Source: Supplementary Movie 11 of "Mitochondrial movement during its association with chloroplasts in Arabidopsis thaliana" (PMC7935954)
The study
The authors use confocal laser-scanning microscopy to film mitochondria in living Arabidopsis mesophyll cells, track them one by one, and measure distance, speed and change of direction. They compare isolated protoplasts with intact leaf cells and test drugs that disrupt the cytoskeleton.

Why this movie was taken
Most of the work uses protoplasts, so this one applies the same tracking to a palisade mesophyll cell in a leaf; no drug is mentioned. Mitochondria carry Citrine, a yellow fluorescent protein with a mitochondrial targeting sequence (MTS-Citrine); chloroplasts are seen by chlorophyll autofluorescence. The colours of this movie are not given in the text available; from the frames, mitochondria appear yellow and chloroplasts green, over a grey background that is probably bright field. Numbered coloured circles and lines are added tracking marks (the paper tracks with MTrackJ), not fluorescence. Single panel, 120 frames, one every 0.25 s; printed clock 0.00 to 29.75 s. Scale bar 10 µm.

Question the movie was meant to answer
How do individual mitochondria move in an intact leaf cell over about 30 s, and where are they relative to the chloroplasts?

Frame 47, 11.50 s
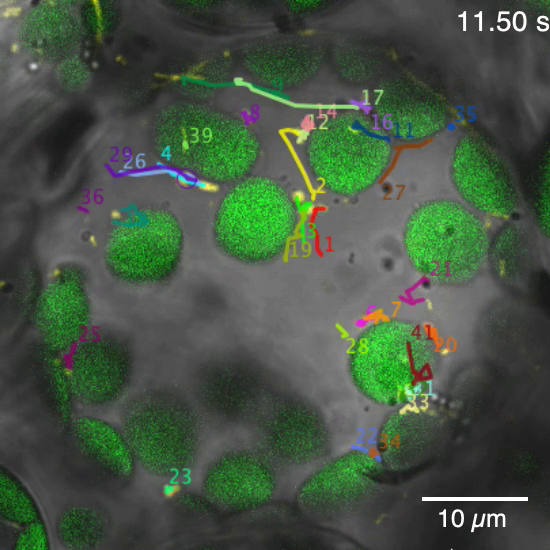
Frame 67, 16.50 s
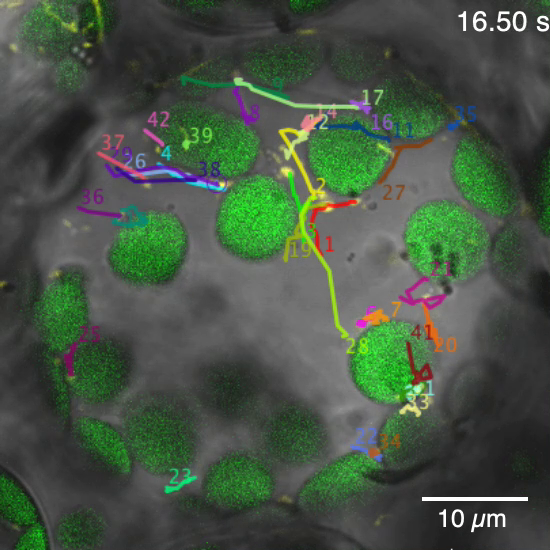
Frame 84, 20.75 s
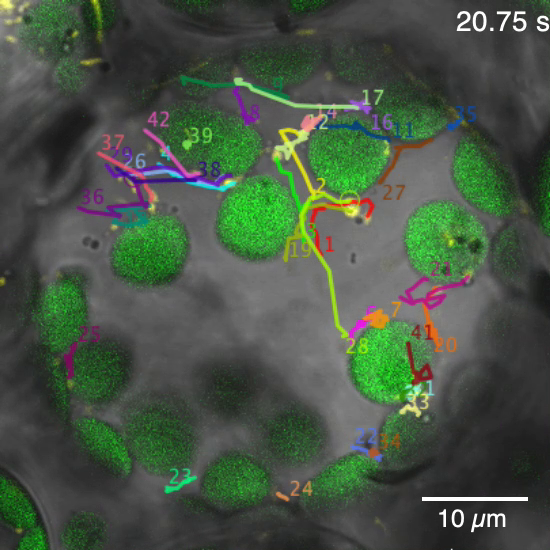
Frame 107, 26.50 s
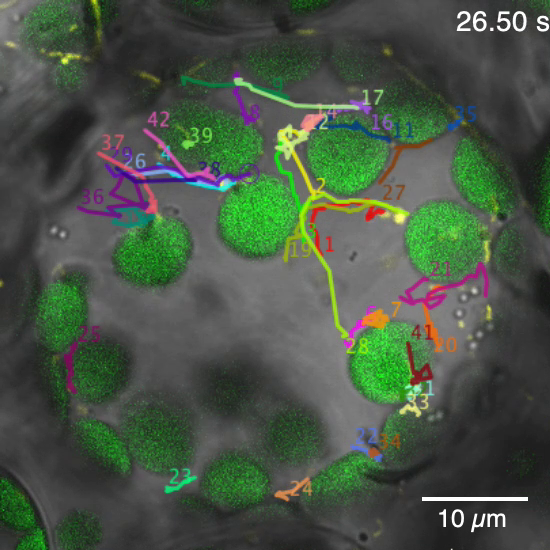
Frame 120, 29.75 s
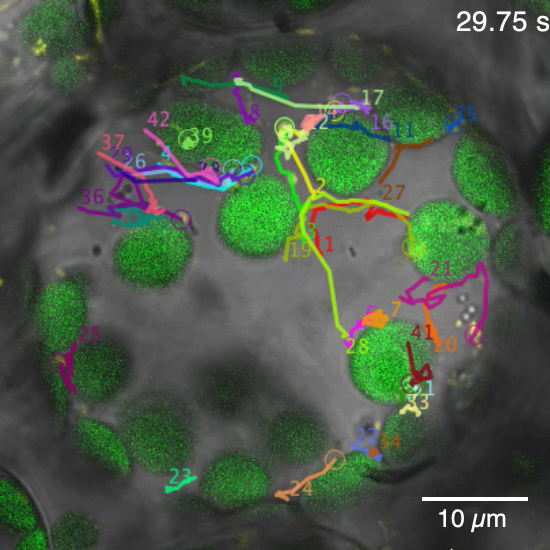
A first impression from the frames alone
Unlabelled bodies gather over one chloroplast before mitochondria appear there and a mixed stream leaves. Seen: several dark round bodies lie over this chloroplast from about 14 s to 21 s. Citrine signal appears among them at about 20-21 s, and bright mitochondria with round bodies then occupy its outer flank and the wall-side corridor. Inference: the bodies may have waited on the same track and been released with the mitochondria. Peroxisomes would be especially interesting, since photorespiration links peroxisomes, mitochondria and chloroplasts, but oil bodies or other vesicles are equally open.

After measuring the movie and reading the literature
Unlabelled bodies and mitochondria cross a chloroplast together
In one leaf cell, filmed once, a loose group of unlabelled bodies creeps across a chloroplast and leaves its edge in the same stream as fluorescent mitochondria; what the bodies are, and whether they wait for or hold on to the mitochondria, is untested.

Three tests could not be run: depth, because there is no z-stack; identity, because the bodies carry no marker; and repetition, because none of the four other movies opened can show the event. Everything below concerns one event in one cell.

Mitochondria in a leaf cell share a thin layer of cytoplasm with other organelles. The grey transmitted-light layer of this movie shows unlabelled, refractile bodies. The first reader proposed that such bodies gathered on a chloroplast, waited, and were released with mitochondria.

The bodies are real. Several, each just under 1 µm wide, lie over this chloroplast, most at 18-19 s. From frame 87 they crowd its outer edge with Citrine-bright mitochondria, and both then run down the wall-side corridor.

The order is less striking than stated. Mitochondria were on this chloroplast for much of the first 11 s, nearly vanished, and returned from about 17 s, not 20-21 s. Nor does the group wait: all six dark bodies that could be tracked drift towards the exit edge at 0.3-0.7 µm/s. One moved less than 1 µm in over 3 s, so brief pauses are possible.

Optics may exaggerate the sequence. Citrine over the chloroplast is measurably blurred in frames 71-80 and sharper in 81-95, and bodies flip from dark to bright individually as they leave. I infer that both report height relative to focus. Yet Citrine is almost absent, not just blurred, in frames 57-64, so in this pass the bodies may really have led. The paper's widened pinhole also weakens the optical account.

Attachment is unproven. Two of eight close bead-mitochondrion pairs held their spacing to 0.06-0.10 µm. Time-shifted pairs reach 0.11-0.13 and bead-bead pairs 0.13-0.14, so shared flow nearly suffices; the steadiest pair remains open. Nearest distances show no excess over shifted ones.

The bodies over the chloroplast are probably those in the stream: one track reaches the edge and the edge cluster is continuous by eye. That part of the first reading stands. Peroxisomes and lipid droplets both remain possible.

The source paper shows the same cell, bodies included, in Supplementary Figs 1a and 8a without comment. The nearest opened work already shows mitochondria, peroxisomes, Golgi, vesicles and an inert tracer sharing streaming speeds, and mesophyll peroxisomes and mitochondria have been tracked with labels. I judge this an ordinary streaming event, a single further instance of a known kind.

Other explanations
1. Waiting and release, or tethering (about 0.12). For: two bead-Citrine pairs kept spacing with SD 0.06 µm (frames 93-103) and 0.10 µm (97-103). Against: only 2 of 8 pairs closer than 1.6 µm are that steady; Citrine shifted by one or two frames gives SDs down to 0.11-0.13, and two bead-bead pairs give 0.13-0.14. Nearest distance has no excess (0.90 µm, against 0.86-0.90 with shifts of one or two frames). The single tightest value is below every null value, so tethering of that pair is not excluded; the nulls are small and weak.
2. Mitochondria arrive later than the bodies by chance, with no depth effect (about 0.08, a variant of streaming). For: Citrine nearly absent in frames 57-64. Against as a full account: blur in frames 71-80.
3. Bodies over the chloroplast are unrelated to the stream (about 0.04). Against: one track reaches the edge at frame 92, and the dark edge cluster is continuous with the beads by eye.
4. Global focus drift or movie artefact (about 0.01). Against: dark and bright bodies coexist in one frame.
IDENTITY, separate: peroxisomes (9-16 per mesophyll cell by EM; about 10 dark bodies in frame 3), lipid droplets and other vesicles all remain open. Untested.

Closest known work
Nearest: PMC4591342 (opened): in N. benthamiana, Golgi, mitochondria, peroxisomes, vesicles and an inert tracer share one velocity profile, means 0.6-1.5 µm/s, fitting passive streaming. Same: different organelles moving at similar speeds. Differs: labelled, populations, not one chloroplast in a mesophyll cell.
PMC13012880 (opened): peroxisomes and mitochondria tracked in Arabidopsis mesophyll; 1.30 and 1.03 µm/s after photorespiratory conditions. Differs: labelled and pooled.
PMC9802074 (opened): EM of chloroplast-peroxisome-mitochondrion complexes in mesophyll. Differs: static.
PMC10940516 (opened): leaf lipid droplets move along actin and pause. Differs: epidermis, no mitochondria.
PMC13680970 (opened): tests hitchhiking and flow between organelles. Differs: epidermis, engineered motors.
PMC4740372 (abstract only): peroxule-mitochondria interactions in high light.
LEFT AS NEW: only this one unlabelled instance of a mixed group leaving a chloroplast edge.

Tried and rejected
First chloroplast mask covered the background; discarded and redone. Crops in checks cut off the chloroplast top; replaced in a check. A whole-cell link of bright contrast to nearby Citrine and the body count at frame 96 are rejected: overlays were counted as bodies. Chlorophyll is lower under dark bodies (high-pass -4 against +13, SD 15, n = 89), but overlay and masking may contribute, so it is not used for depth. Nearest-neighbour pairing: no excess over small time shifts. Steady spacing: not clearly beyond shifted pairs. Body counts in the corridor by detector include ring artefacts.

